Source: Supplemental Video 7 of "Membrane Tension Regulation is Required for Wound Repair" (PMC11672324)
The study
The authors use a two-photon laser to make a small wound in the plasma membrane of cultured human umbilical vein endothelial cells (HUVEC), film the repair, and study membrane trafficking and membrane tension.

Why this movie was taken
It illustrates an image-analysis method on one wounded cell. These are segmented spots, not raw fluorescence. Red: spots of TfR-pHuji, a pH-sensitive reporter that brightens when early endosomes fuse with the plasma membrane; according to the methods, spots from frames 3-10 are mapped together, so red is not a live signal at each time point. Green: EGFP-Amphiphysin-1 spots, a marker of late-stage clathrin-mediated endocytosis. Blue lines: nearest-neighbour distances between red spots in circle 1 and green spots. Small white circle: wound ROI; larger white outline: circle 1, the region nearest the wound; red triangle: wound site. The white dashed cell outline is drawn only in the first 15 frames. Single panel, 100 frames, about 1.5 s apart, clock -00:02 to 02:32 (min:s), wounding at 0. Scale bar probably 10 µm (not confirmed).

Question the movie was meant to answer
How are the green spots placed relative to the red spots near the wound, and do the distances change over time?

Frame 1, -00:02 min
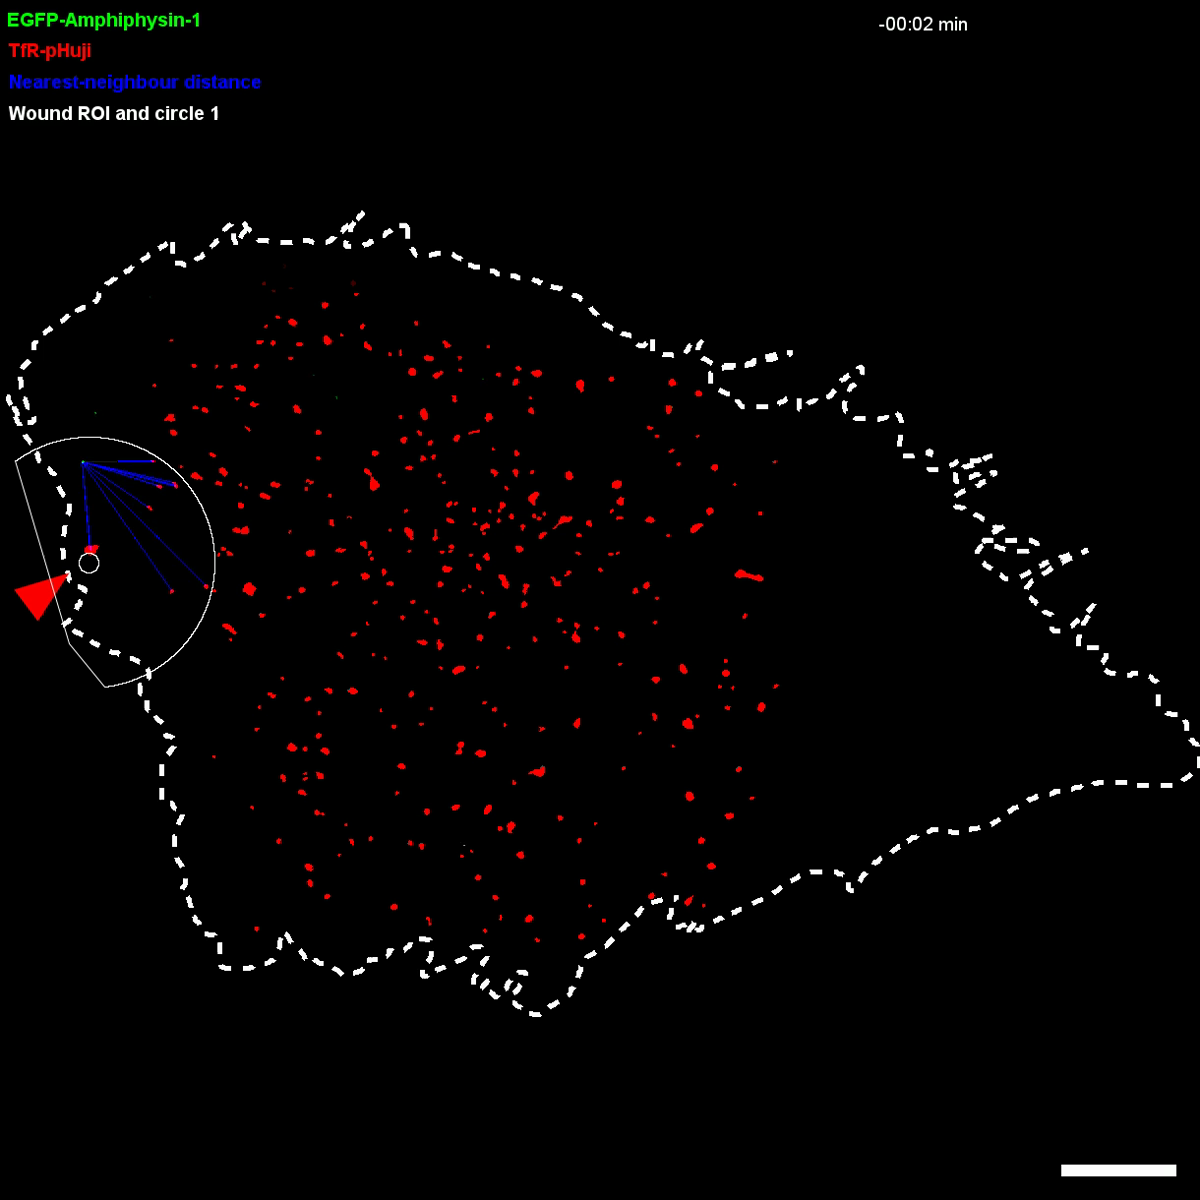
An endothelial cell constantly trades membrane between its surface and its endosomes. Early endosomes carrying transferrin receptor can fuse with the plasma membrane, adding area; clathrin-coated pits take membrane back, and late in that process the BAR-domain protein amphiphysin-1 binds the curved pit neck and helps recruit dynamin, which cuts the vesicle free. In HUVEC, a membrane tear triggers calcium-dependent early endosome fusion near the wound within about 10 s, supplying membrane for resealing (PMC10161044). Excess membrane may then need retrieving. The laser is about to tear this HUVEC at its edge, testing whether endocytosis follows near the sites of endosome fusion.

The cell is still intact, two seconds before wounding, and late-stage endocytosis is sparse: only one amphiphysin-1 spot is detected in the region nearest the future wound, with very few faint ones elsewhere. Every distance line from the TfR-pHuji sites there therefore ends on that single spot, and most are long. The many TfR-pHuji spots across the cell body, including a cluster beside the wound site, are not evidence of fusion now; they are pooled from frames 3-10, roughly the first dozen seconds after wounding, and serve as a fixed map. Segmentation may also miss weak amphiphysin-1 assemblies, so this baseline means few detected sites, not no endocytosis.

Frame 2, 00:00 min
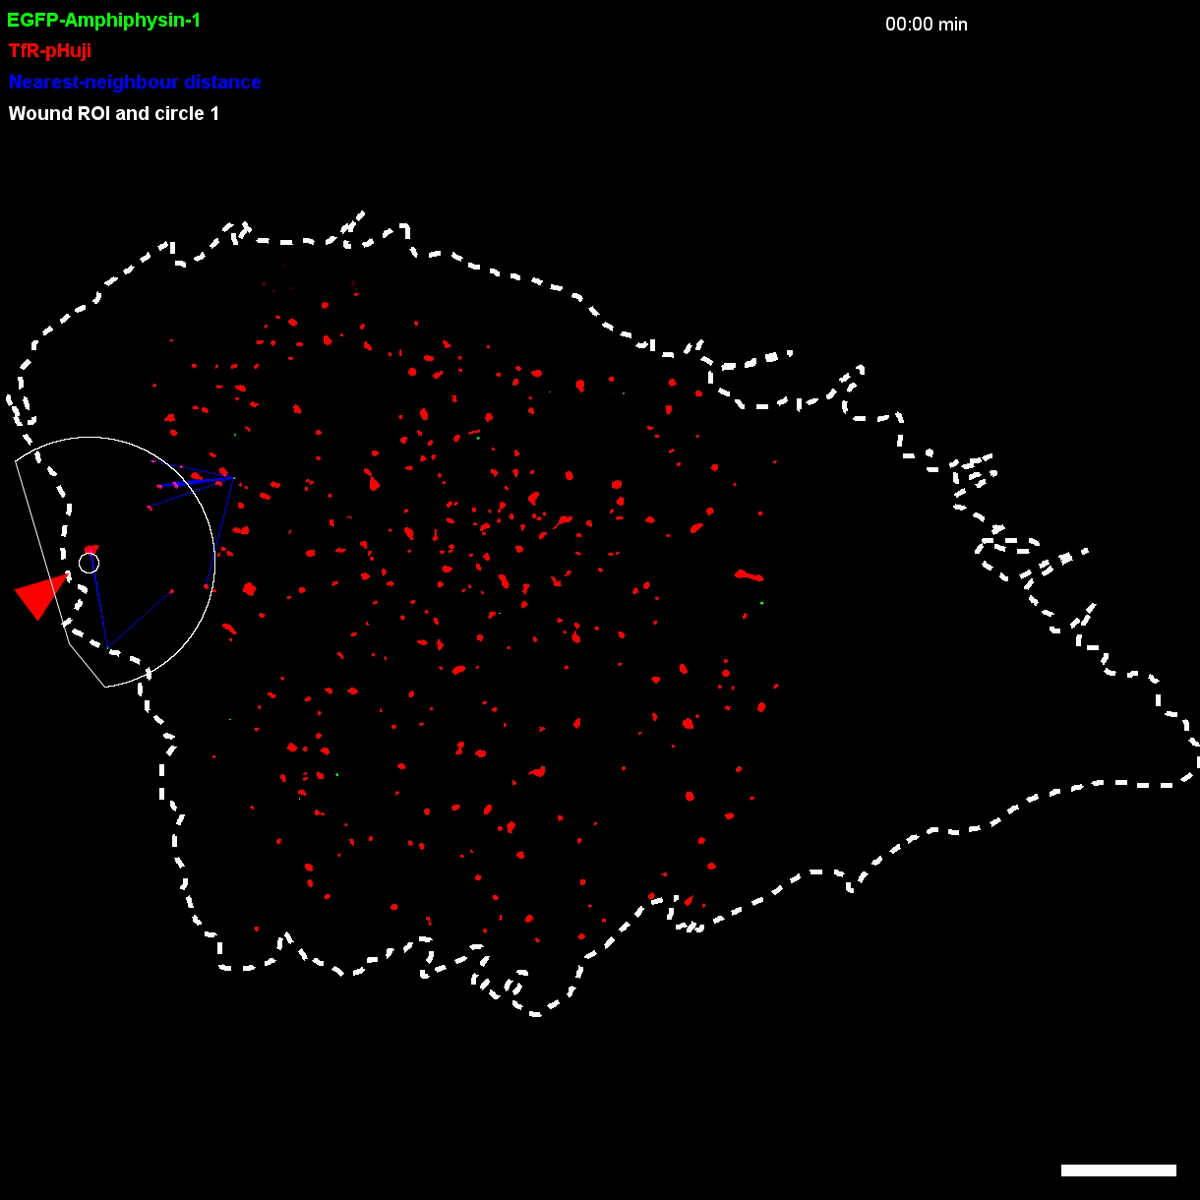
The endothelial cell is probably still intact, so this is a second look at its baseline rather than its first response. Other movies of the study label the 00:00 frame as before wounding, and in one of them the wounding dye first enters a frame later. The one amphiphysin-1 spot near the wound site is gone, and the TfR-pHuji sites in circle 1 now pair with two others: a faint spot at the cell margin on the far side of the wound site, and one just outside circle 1, deeper in the cell. A handful of additional spots lie scattered through the cell body, with no bias toward the site.

This looks like ordinary turnover: amphiphysin-1 assembles briefly at pit necks and is lost rapidly after scission in other cells (PMC3062526), although faint spots crossing the detection threshold would look the same. The cluster beside the wound site remains about as far from its nearest amphiphysin-1 spot as before. Partners can therefore switch, and distances change, without any injury; later changes of this size should not be read as a wound response.

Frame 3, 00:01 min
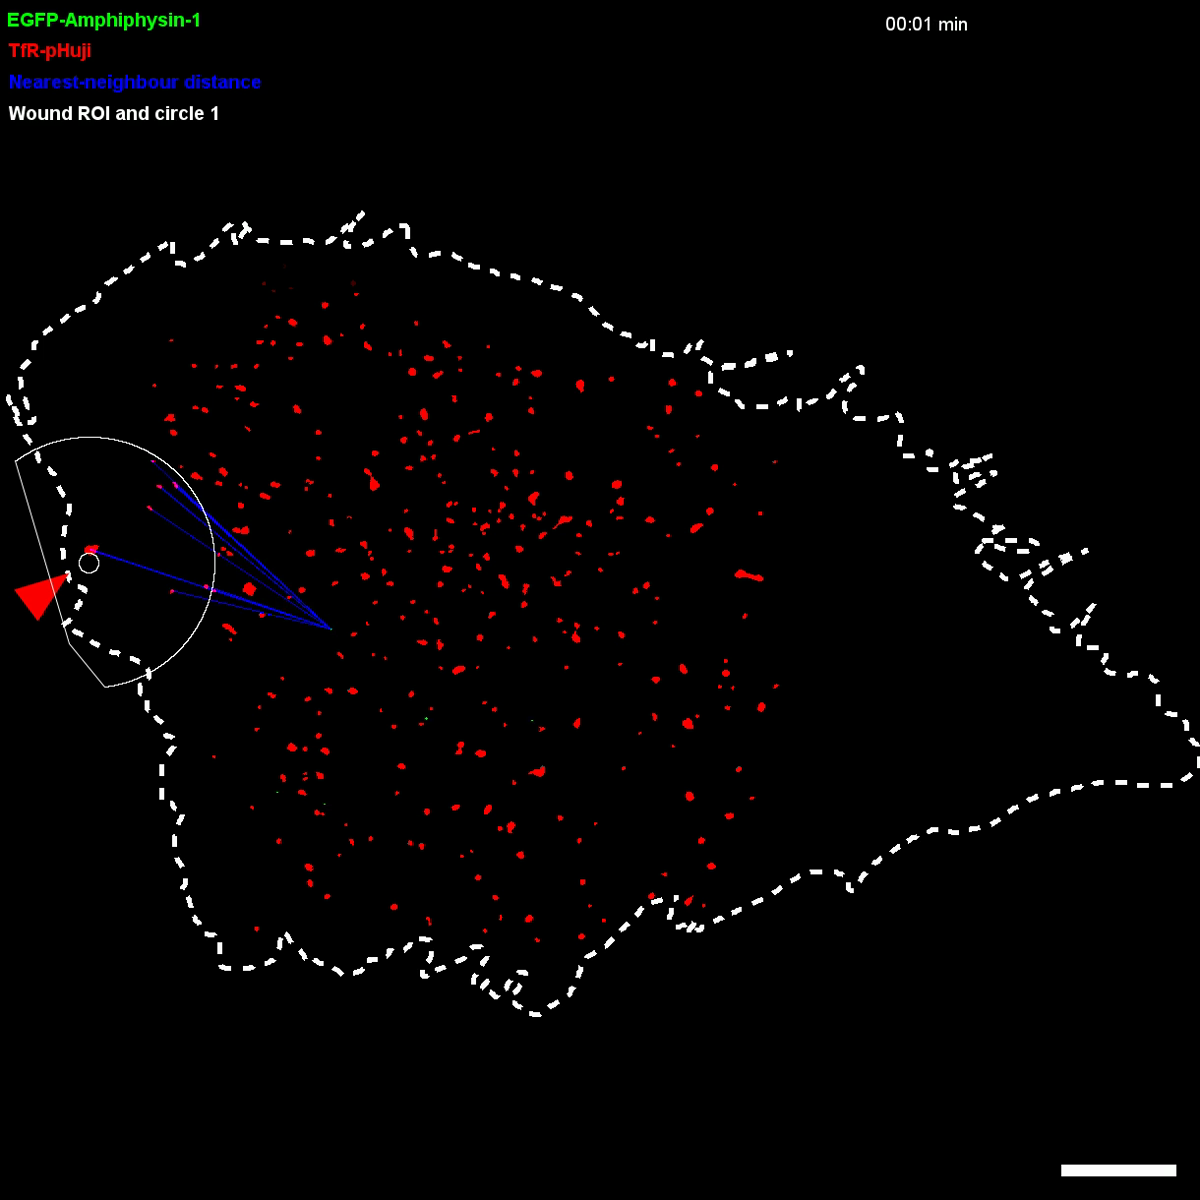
The laser has probably just torn the membrane, and in this first frame after wounding the endothelial cell shows no endocytic response at the injury; circle 1 contains no detected amphiphysin-1 spot. Every TfR-pHuji site there pairs with a single amphiphysin-1 spot in the cell body, about twice circle 1's radius from the wound. The distances have lengthened because the two closer partners disappeared, while the pooled fusion map stayed fixed. Calcium probably enters within milliseconds, but building new coated pits generally takes tens of seconds, so a wound-driven endocytic response would be expected later.

I would soften my earlier reading of ordinary turnover: nearly all detected spots across the cell have been replaced in about 1.5 s, whereas amphiphysin-1 at pits usually lasts several seconds or more in other cells. Weak assemblies crossing the detection threshold are therefore at least as likely. The laser or a sudden tension change could disrupt pits locally, but spots also vanished far away, so this frame cannot show it. Calcium-triggered fusion may be starting now, but the pooled map cannot time it.

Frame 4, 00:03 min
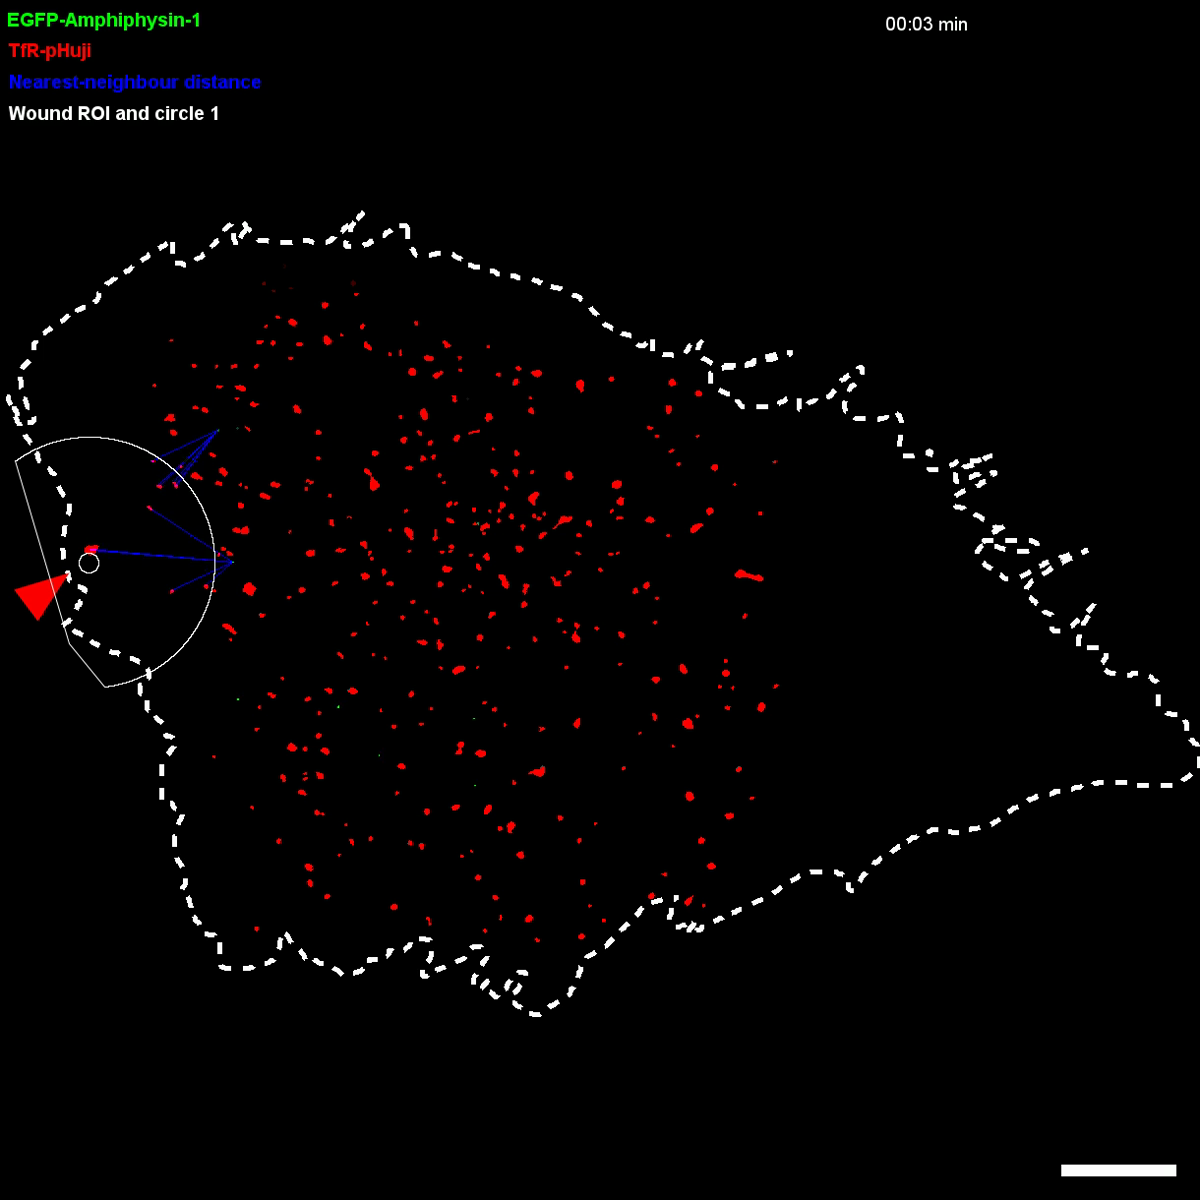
Three seconds after wounding, late-stage endocytosis is still not detected in circle 1, although two amphiphysin-1 spots have appeared just outside it, toward the cell body. The TfR-pHuji sites now divide between these two, so their distances shorten. The cluster beside the wound is still slightly more than one circle radius from its nearest partner, compared with about two radii before.

This is probably not recruitment to the injury. A few other amphiphysin-1 spots appear deep in the cell at the same time, most of the earlier ones have gone, and with so few spots one or two appearances can reset every distance. The shortening only reverses the lengthening of the last interval, within baseline flicker.

This frame lies within the window pooled for the fusion map, so endosomes may be adding membrane now. If that membrane lowers tension, as in other cells, it could make pit necks easier to bend, but a real response should bring amphiphysin-1 spots that persist or keep accumulating near those sites.

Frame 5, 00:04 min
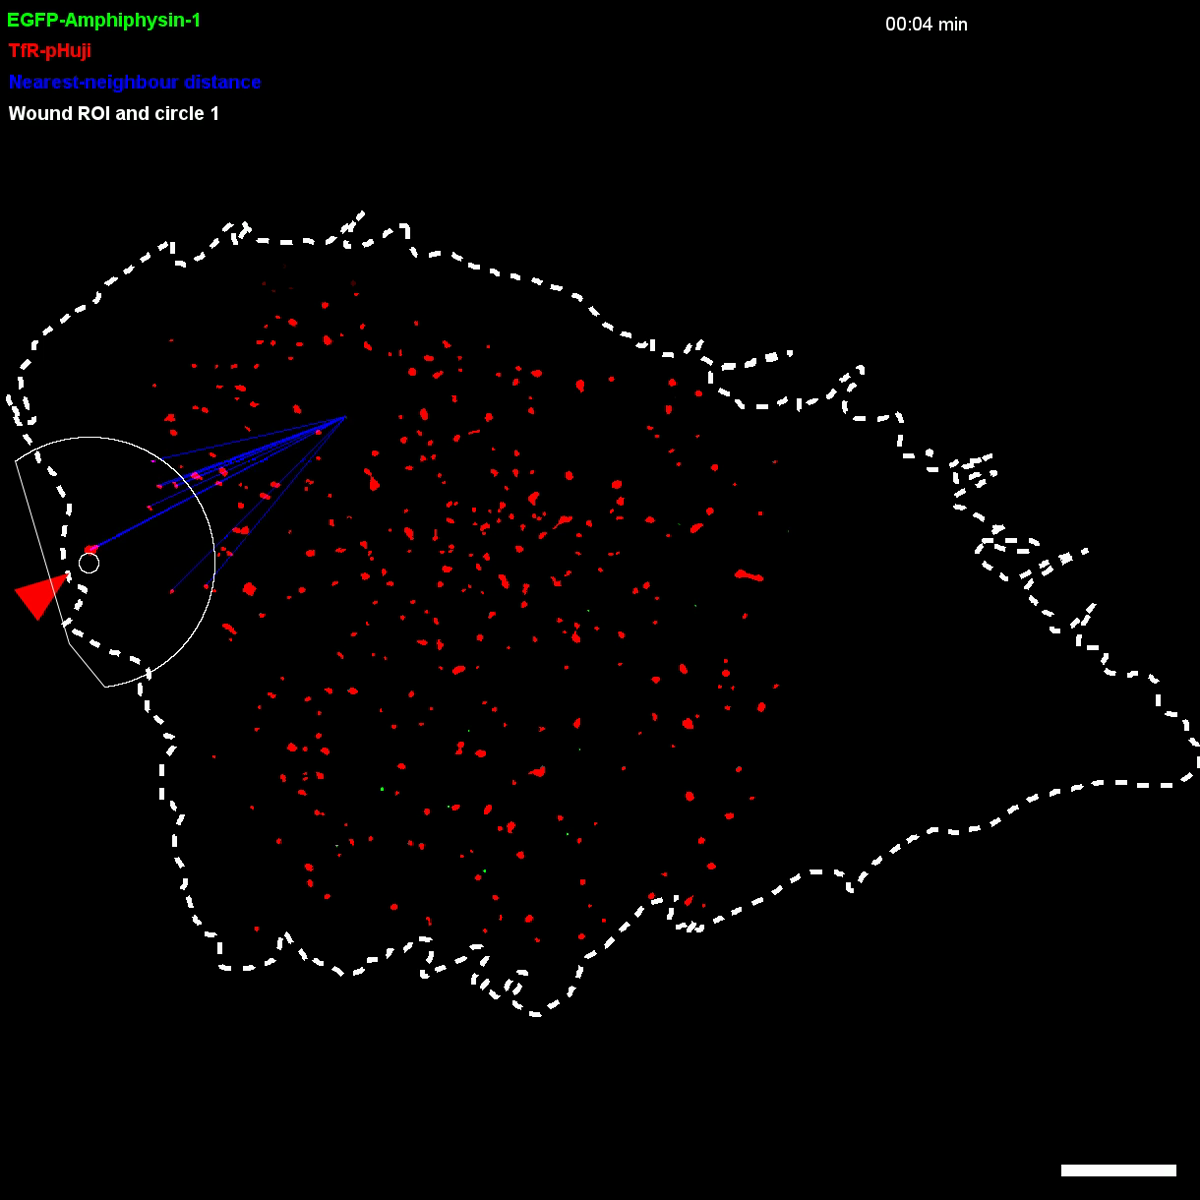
Four seconds after wounding, the endothelial cell has not built up late-stage endocytic sites near the injury. Both amphiphysin-1 spots just outside circle 1 have gone after one frame, supporting the reading that they were baseline flicker rather than recruitment. All the TfR-pHuji sites there now pair with one faint spot in the cell body; for the cluster beside the wound, that is a little over two circle radii away, the longest separation since the injury.

About ten other amphiphysin-1 spots are scattered deep in the cell, mostly away from the wound, and nearly all are in new places. That is not clearly more than before, so it shows neither a global rise nor a shift of the protein away from the wound.

Calcium could still be priming the response: in nerve terminals it activates calcineurin, which dephosphorylates amphiphysin and dynamin and promotes endocytosis. Whether this operates here is a guess, and pits would still need time to mature.

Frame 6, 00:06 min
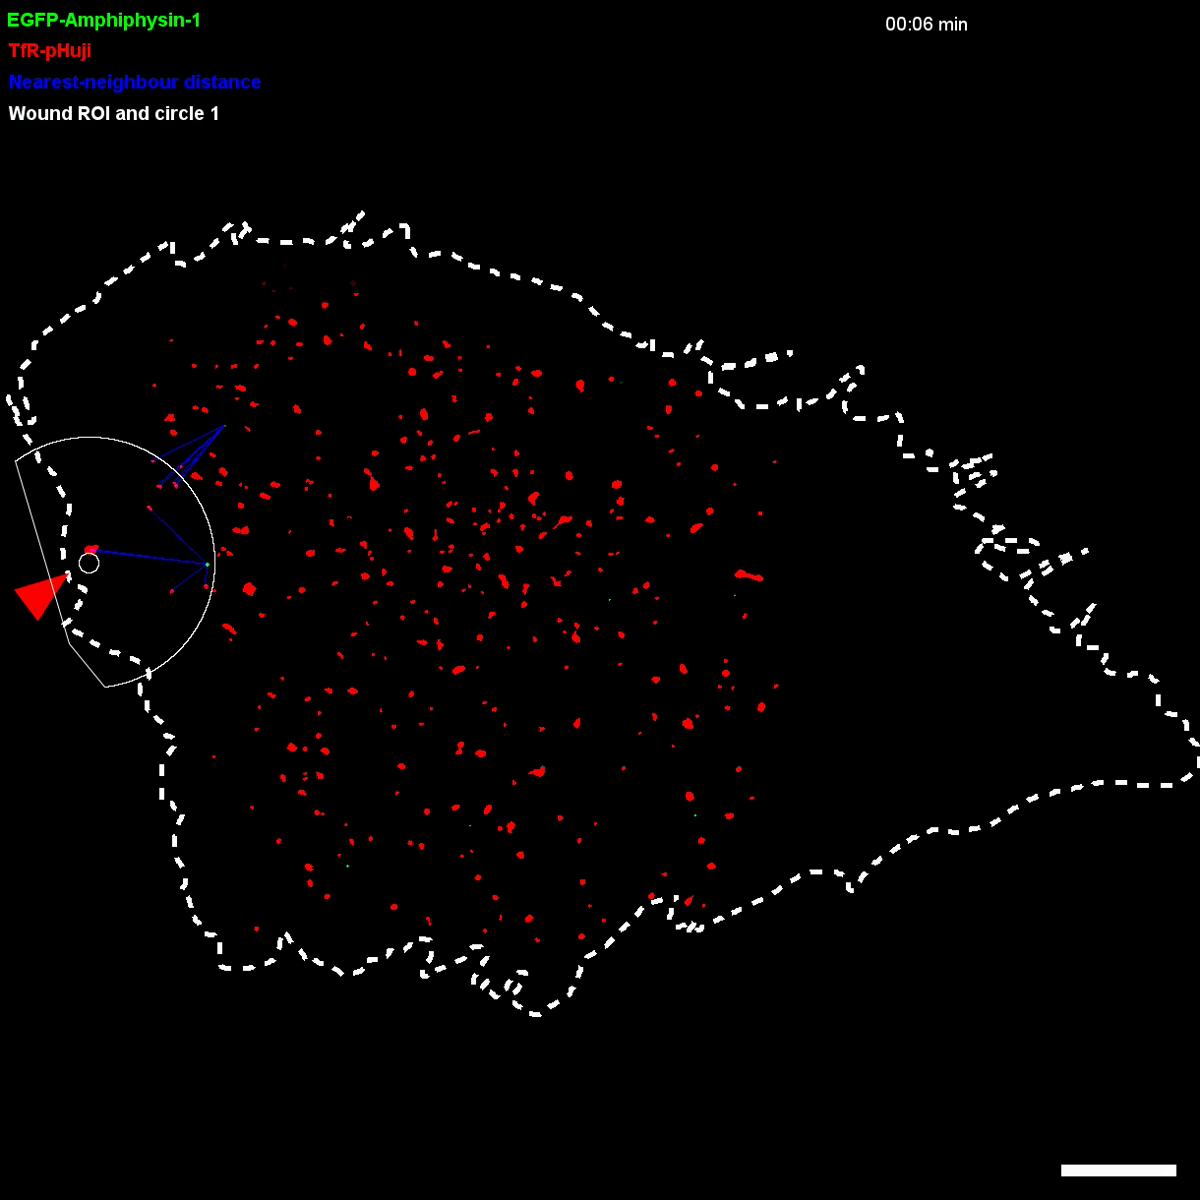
The endothelial cell now has one late-stage endocytic site in circle 1, after three frames with none detected there. This amphiphysin-1 spot lies just inside the border facing the cell body, and a fainter one has appeared just outside the circle. The TfR-pHuji sites divide between them, so all the distances shorten. For the cluster beside the wound, the gap falls from more than two circle radii to a little under one.

Six seconds is probably too short to build a coated pit from scratch. If this spot is a real pit, it probably began assembling before the injury, and calcium or lower tension could at most have hastened its last step. Chance is just as plausible: the spot sits far from the wound itself, and similar spots have come and gone within one frame.

Elsewhere only about half a dozen faint spots remain, in new places, so endocytosis has not risen cell-wide. Whether this spot persists or gains neighbours will be more telling than the shortened distances.

